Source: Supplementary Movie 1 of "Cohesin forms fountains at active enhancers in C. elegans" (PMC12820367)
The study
The authors use C. elegans to ask what the cohesin complex containing the subunit COH-1 does to chromosome folding, gene expression and, in this part, behaviour. COH-1 can be cut in living animals by a heat-shock-induced protease (TEV) when it carries a TEV cleavage site.

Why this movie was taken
It is the control of a pair of movies on locomotion. The animals (strain PMW366, "TEV control") were heat-shocked as L1 larvae to express TEV but have no cleavage site in COH-1, so COH-1 stays intact. They crawl on an agar plate without bacterial food; the legend says 20 h after TEV induction, while the behaviour methods say young adults. Single greyscale panel, no fluorescent marker; worms appear dark on a lighter background. The methods describe 3-min recordings at 10 frames per second, at 22 °C, with about 50 animals per movie; this file has 600 frames. No clock or scale bar is given.

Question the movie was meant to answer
How do control worms move, hold their bodies and travel across the plate when there is no food?

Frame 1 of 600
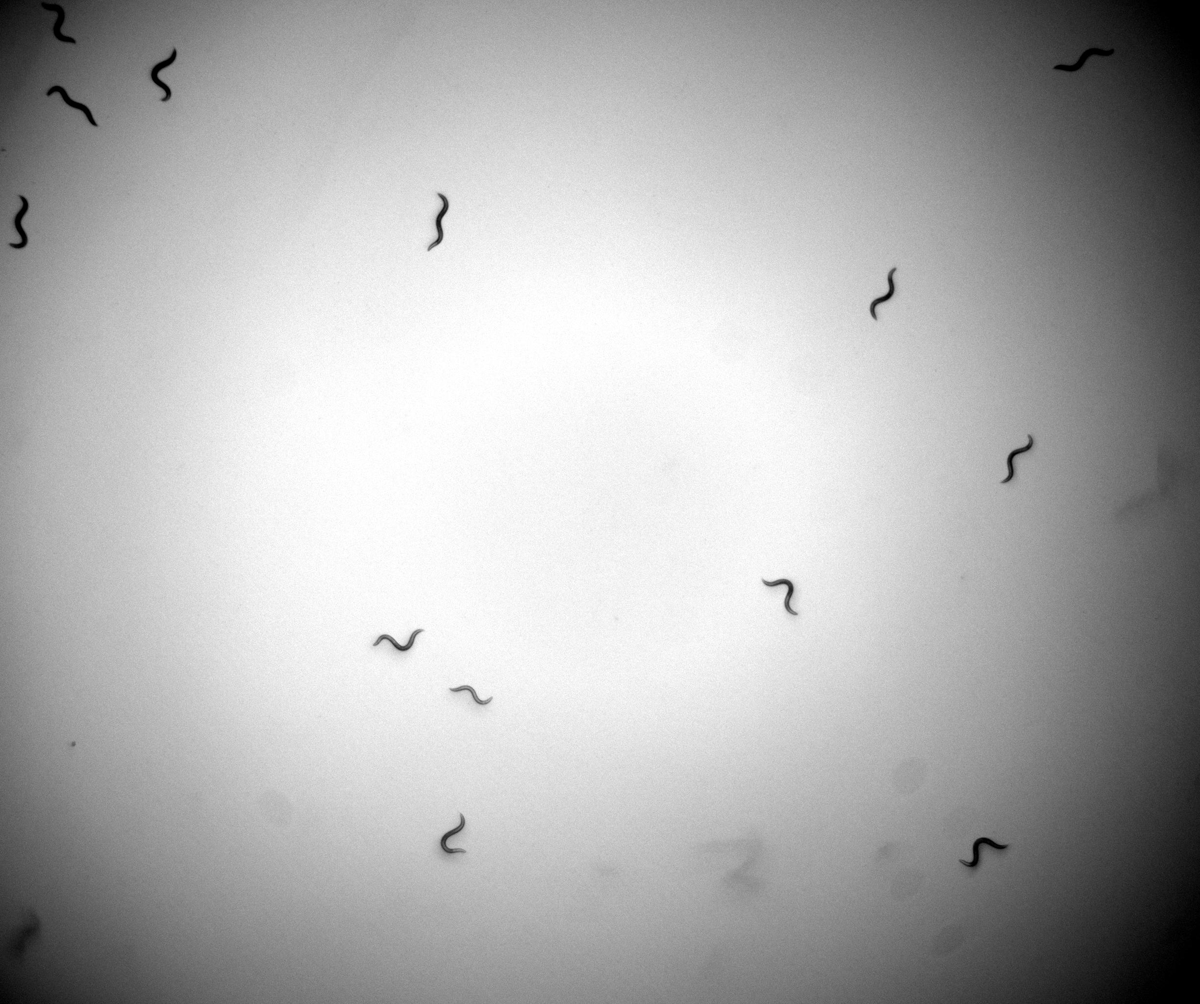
Each animal here is a neuromuscular wave generator. In C. elegans crawling on agar, the worm lies on its side. Cholinergic motor neurons contract body-wall muscle on one side while GABAergic neurons relax the opposite side, and stretch feedback passes each bend to the next segment. The waves run opposite to the direction of travel, and the thin water film presses the worm against the agar so that it pushes forward rather than slipping. Command interneurons choose forward or backward movement. Off food, worms are known first to search locally with many reversals and sharp turns, then to roam in longer runs.

The experiment asks whether this circuit needs intact COH-1 cohesin. These controls received heat shock and TEV protease, but their COH-1 cannot be cut, so they set the baseline for posture and travel.

About thirteen worms are spread singly across the bare agar, with no clumping. Most hold S-shaped bodies with about one to one and a half waves, the posture expected of crawling. One near the lower edge is hooked more deeply, perhaps at the start of a turn. None is rod-straight or tightly coiled, so muscle tone and alternating bending look intact. A single frame cannot show speed, direction or reversals.

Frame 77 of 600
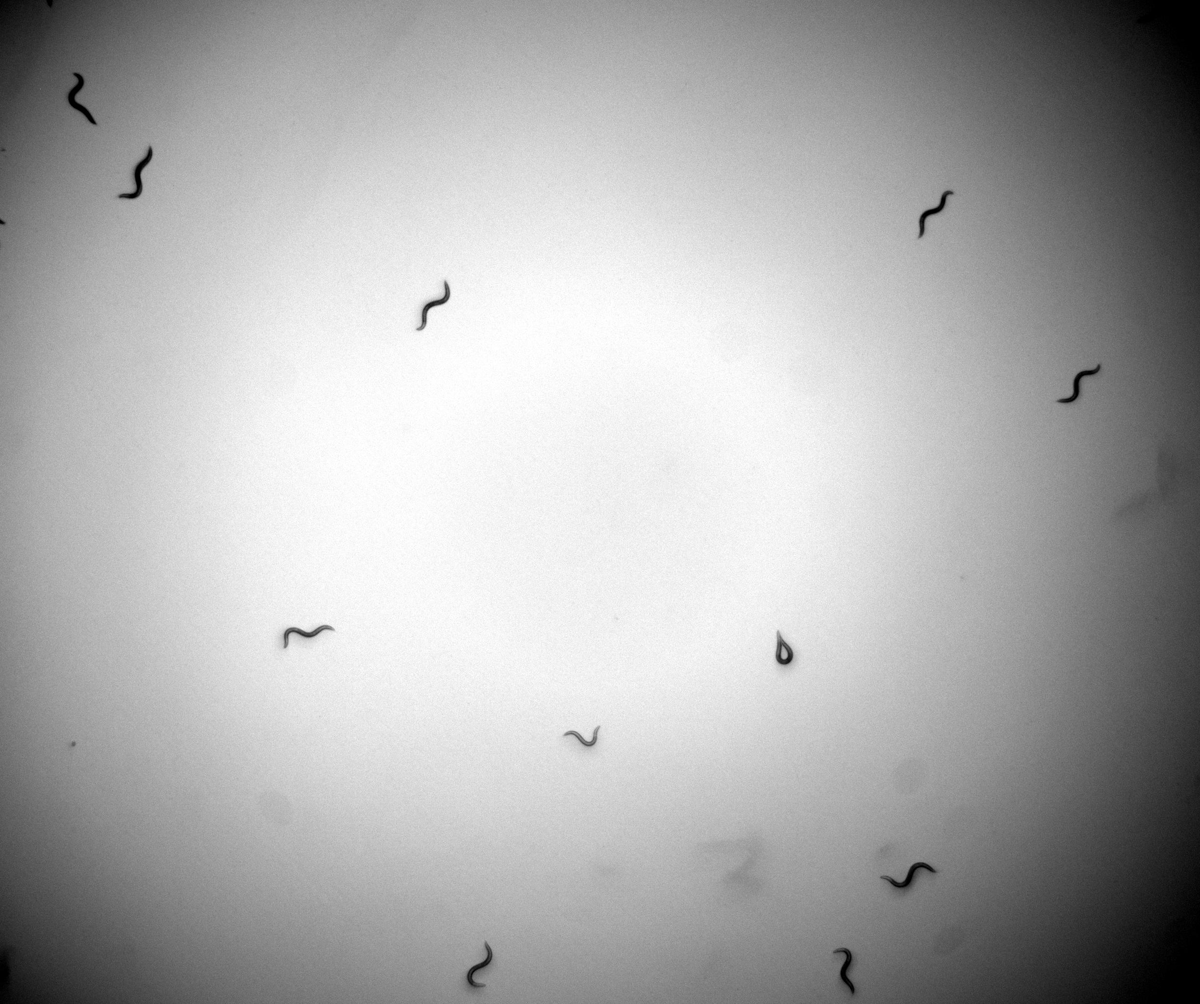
The motor circuit is driving sustained crawling in most animals, so the S-postures were travelling waves rather than fixed poses. Their bends change phase as most bodies advance roughly one and a half to two body lengths, without the shapes breaking up. Headings differ between worms, which argues against one shared attractant. Three animals have left the field, or all but left it, and one has entered from below.

Two worms interrupt their runs. One in the interior curls its leading end progressively until the body closes into a tight loop. This is an omega turn, a deep, one-sided bend that sharply reorients the animal. In other work, command and head-bending neurons bias contraction toward one side, often after a reversal; none precedes this one. At the left edge, another worm folds its head back into a tight hairpin and slips out of the field, with no time in view to show what came before. A third worm, at upper left, backs up by about half a body length and then goes forward on a new heading, so backward drive can also switch on without a loop. All three fit off-food search.

The hooked worm I suspected was starting a turn instead straightened and ran on, so its hook was an ordinary deep bend or the end of a turn.

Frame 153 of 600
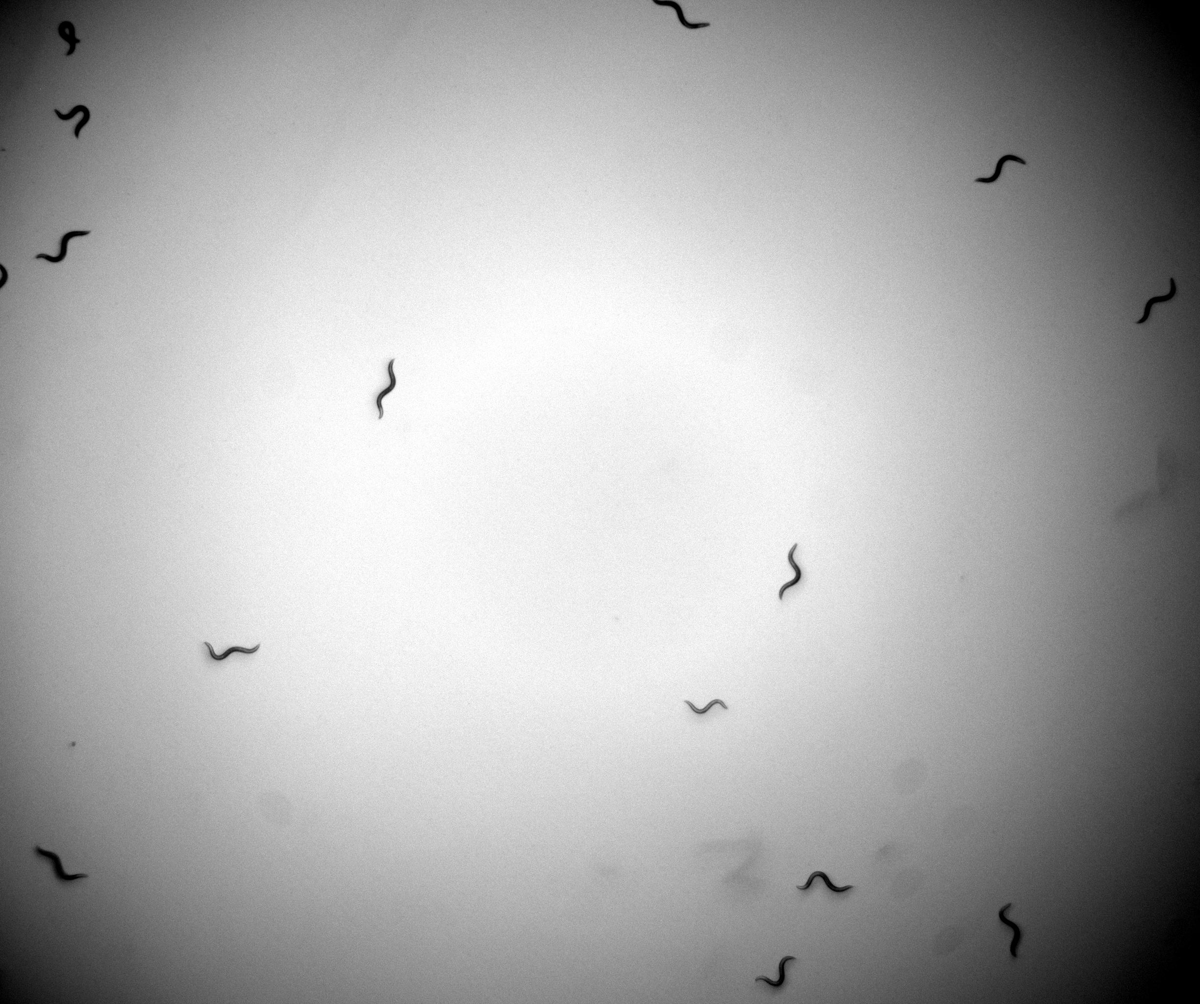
The search circuit is alternating runs with reorientations, using several kinds of turn. The looped worm completes its omega turn: its head slides out past its tail, the body uncurls, and it resumes regular waves on a nearly opposite heading, travelling about one body length away from the loop. The deep bend was therefore a transient command, with the crawling rhythm restored straight after.

At upper left, two worms reverse before they turn. One had crawled out over the upper edge and comes back tail first at the same place, or is replaced there by another worm backing in; the trailing end, its head, then curls over into a tight coil. Its neighbour advances, backs up by nearly a body length, then folds its head into a hook. This reversal-then-turn sequence was missing from the interior omega turn; in other work, backward command interneurons precede the turn. The two come within about half to three quarters of a body length while one is backing in, so the neighbour's reversal may be a response to it, but I see no contact. Near the lower edge, another worm changes heading through a hooked arc, without closing a loop.

The other interior worms keep running, mostly covering one and a half to two body lengths, and animals cross the field's edges both ways, so dispersal continues.

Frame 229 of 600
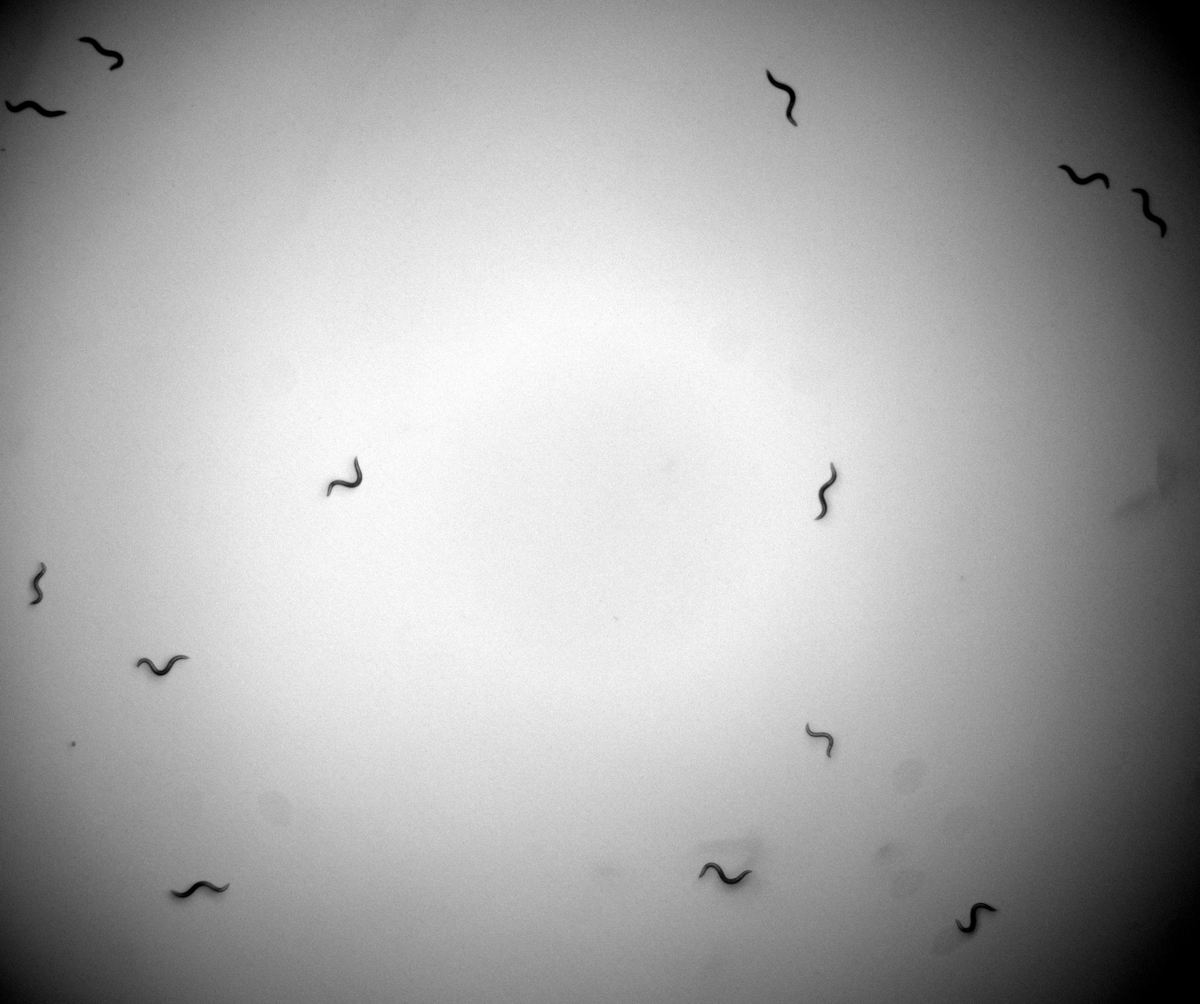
The search circuit turns its reorientations back into runs. At upper left, the coiled worm slides out of its loop and crawls toward the field's interior, while its hooked neighbour straightens and heads for the edge, so both turns end in regular waves on diverging paths.

Near the lower right, another worm makes a full omega turn: it hooks, closes into a loop, reopens, and leaves on a heading turned by somewhat more than a right angle, with no reversal first. Its loop clears faster than the upper-left coil, so turn duration varies. In other work, SMD and RIV neurons drive such deep bends, usually ventrally; the side cannot be told here.

Elsewhere, runs carry most interior worms about one to two and a half body lengths. The small, pale worm, about a quarter shorter than the others, covers three of its own lengths, so its small body is not slow. It gradually swings downward without looping, probably through a slight bias between its bends. At upper right, two runners converge to within half a body length head to head, yet neither has reversed. Three animals leave and one enters, continuing the dispersal.

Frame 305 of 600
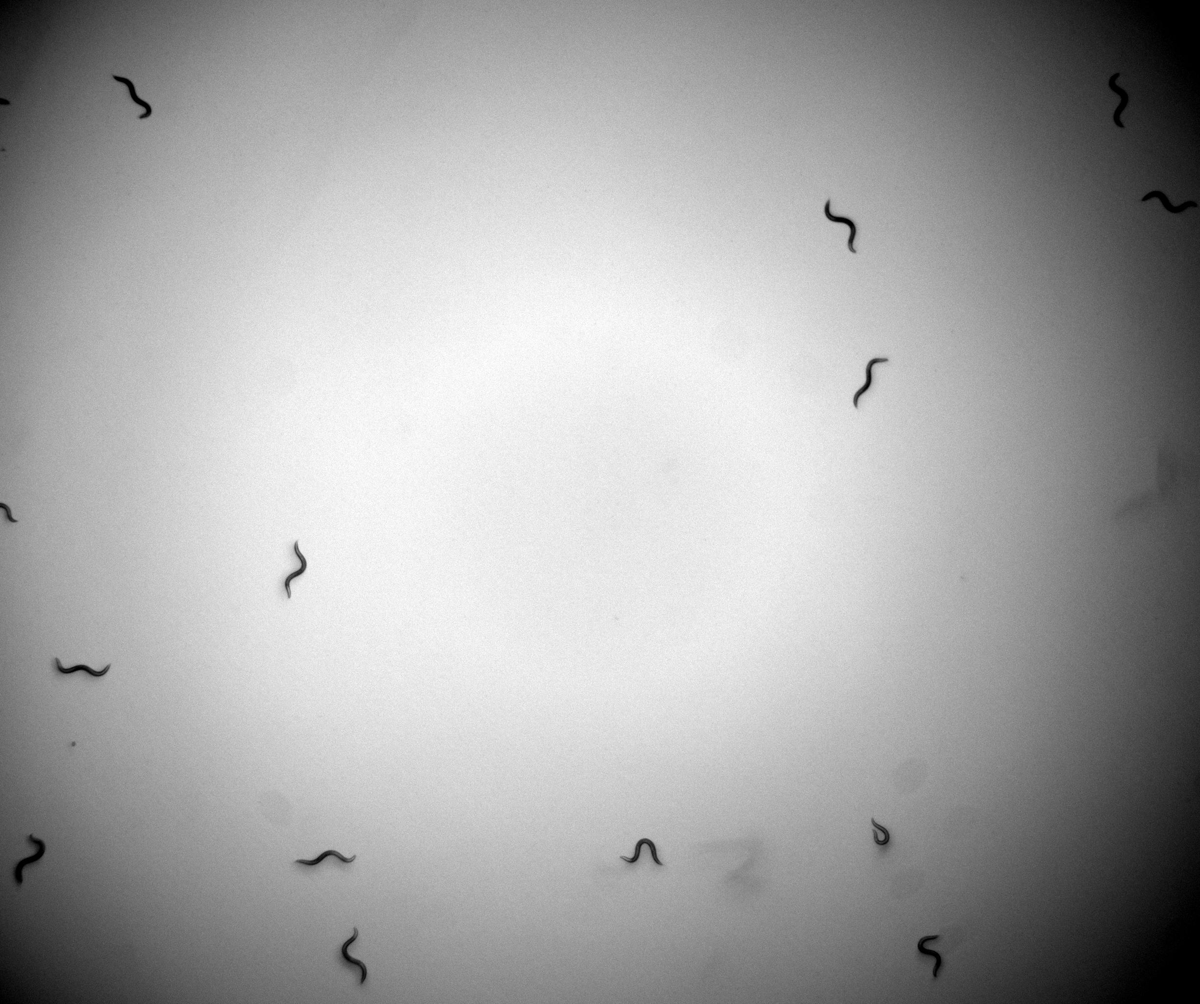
The circuit keeps worms running even through physical contact. At upper right, the two converging runners meet: one's nose reaches the other's flank, they overlap, then separate, one continuing upward and the other toward the right edge. Neither backs up, though the one that led with its nose slows during the crossing. In other work, nose touch drives reversal mainly through ASH, with smaller roles for FLP and OLQ (PMC2729924). This touch was perhaps too light to trigger it, which weakens my guess that mere proximity caused the earlier upper-left reversal.

Turning continues independently elsewhere. The small, pale worm runs forward with no reversal, then abruptly folds almost into a closed loop: its gentle steering gives way to an omega-type turn. Near the lower edge, the worm that made the earlier omega turn folds its head back into a tight hairpin, again from forward crawling, and by the end its front half already points to the bottom margin. Another animal nearby develops a deep bend; whether it becomes a full turn is not yet clear.

Other interior worms mostly cover one to two and a half body lengths with regular waves. Two animals are slipping out at the left edge while two enter, at the left and bottom edges, so dispersal continues without clumping.

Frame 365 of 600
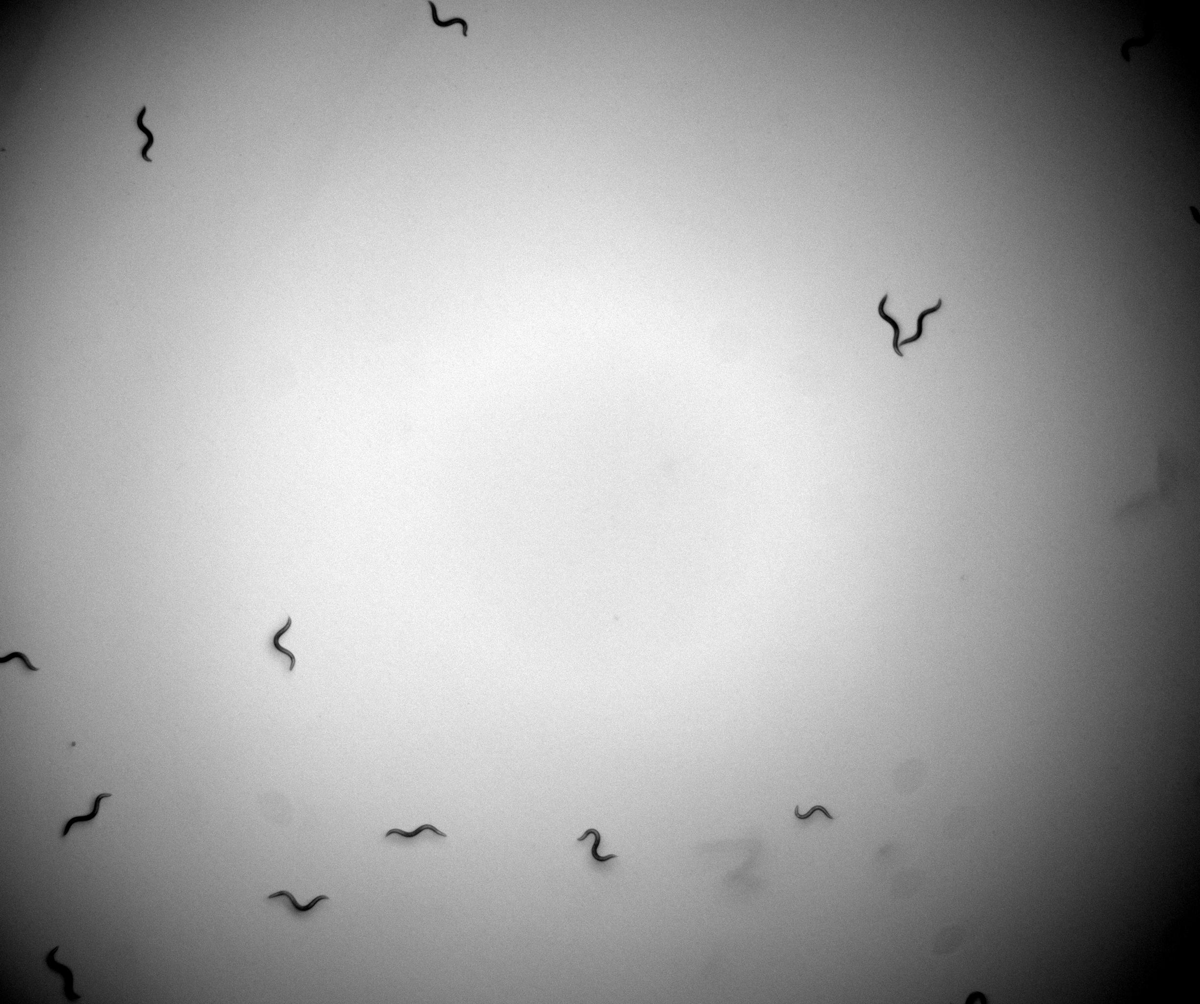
The runs keep being restored after turns, and much of the course change now comes from graded steering rather than omega loops. The small, pale worm uncurls and crawls off toward the left on regular waves, so its omega turn was again brief and nearly reversed its heading.

Near the lower edge, the hairpinned worm's body follows its head around the bend and crawls out over the bottom margin, a turn of about a right angle. The deeply bent one advances only about a body length and then bends its head upward again, without closing a loop. Two more worms at lower left change course by different means, both without reversal. One folds its head over in a deep, open hook, yet the waves that follow carry it off within a few tens of degrees of its old course; the other swings left by roughly 60° over several ordinary bends. Head motor neurons probably bias successive bends to one side, and a single deep bend need not commit the animal to a turn.

At upper right, two worms pass in opposite directions, and one's head meets or nearly meets the other's flank and tail. Neither reverses, another hint that light encounters rarely interrupt forward drive. The upper-left worm covers less than a body length, so speed varies between animals. Worms still enter and leave singly.

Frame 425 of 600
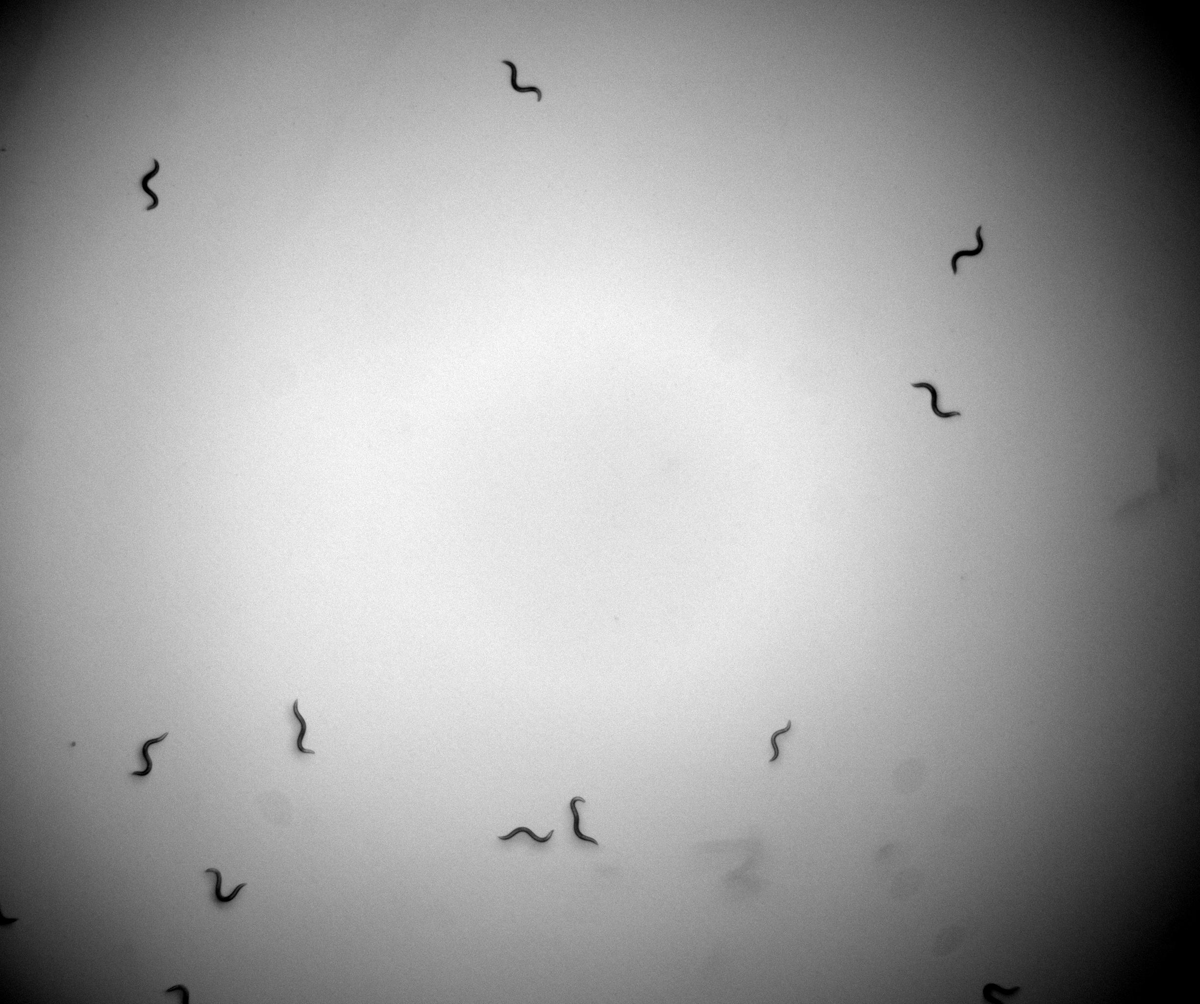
Forward drive dominates, and most heading changes are now steered within the crawling wave rather than made by omega loops. The small, pale worm bends deeply as it travels left, then arcs upward over one to two body lengths while its alternating waves continue. This worm has now looped once and steered gradually twice, so one animal uses both modes. In other work, head-bending motor neurons such as SMB and SMD set that bias. A lower-left worm likewise hooks from upward to leftward and slips out at the edge.

The strongly bent worm near the lower edge never closes a loop: its hook relaxes and its body realigns upward, but it gains only about half a body length, so it probably made a slow, partial turn. A steady runner has closed to about half a body length from its flank, with no response yet.

The upper-right pair separates without reversing, as their earlier pass suggested. Most other interior worms advance one to two body lengths, and singles still leave and enter, so dispersal continues.

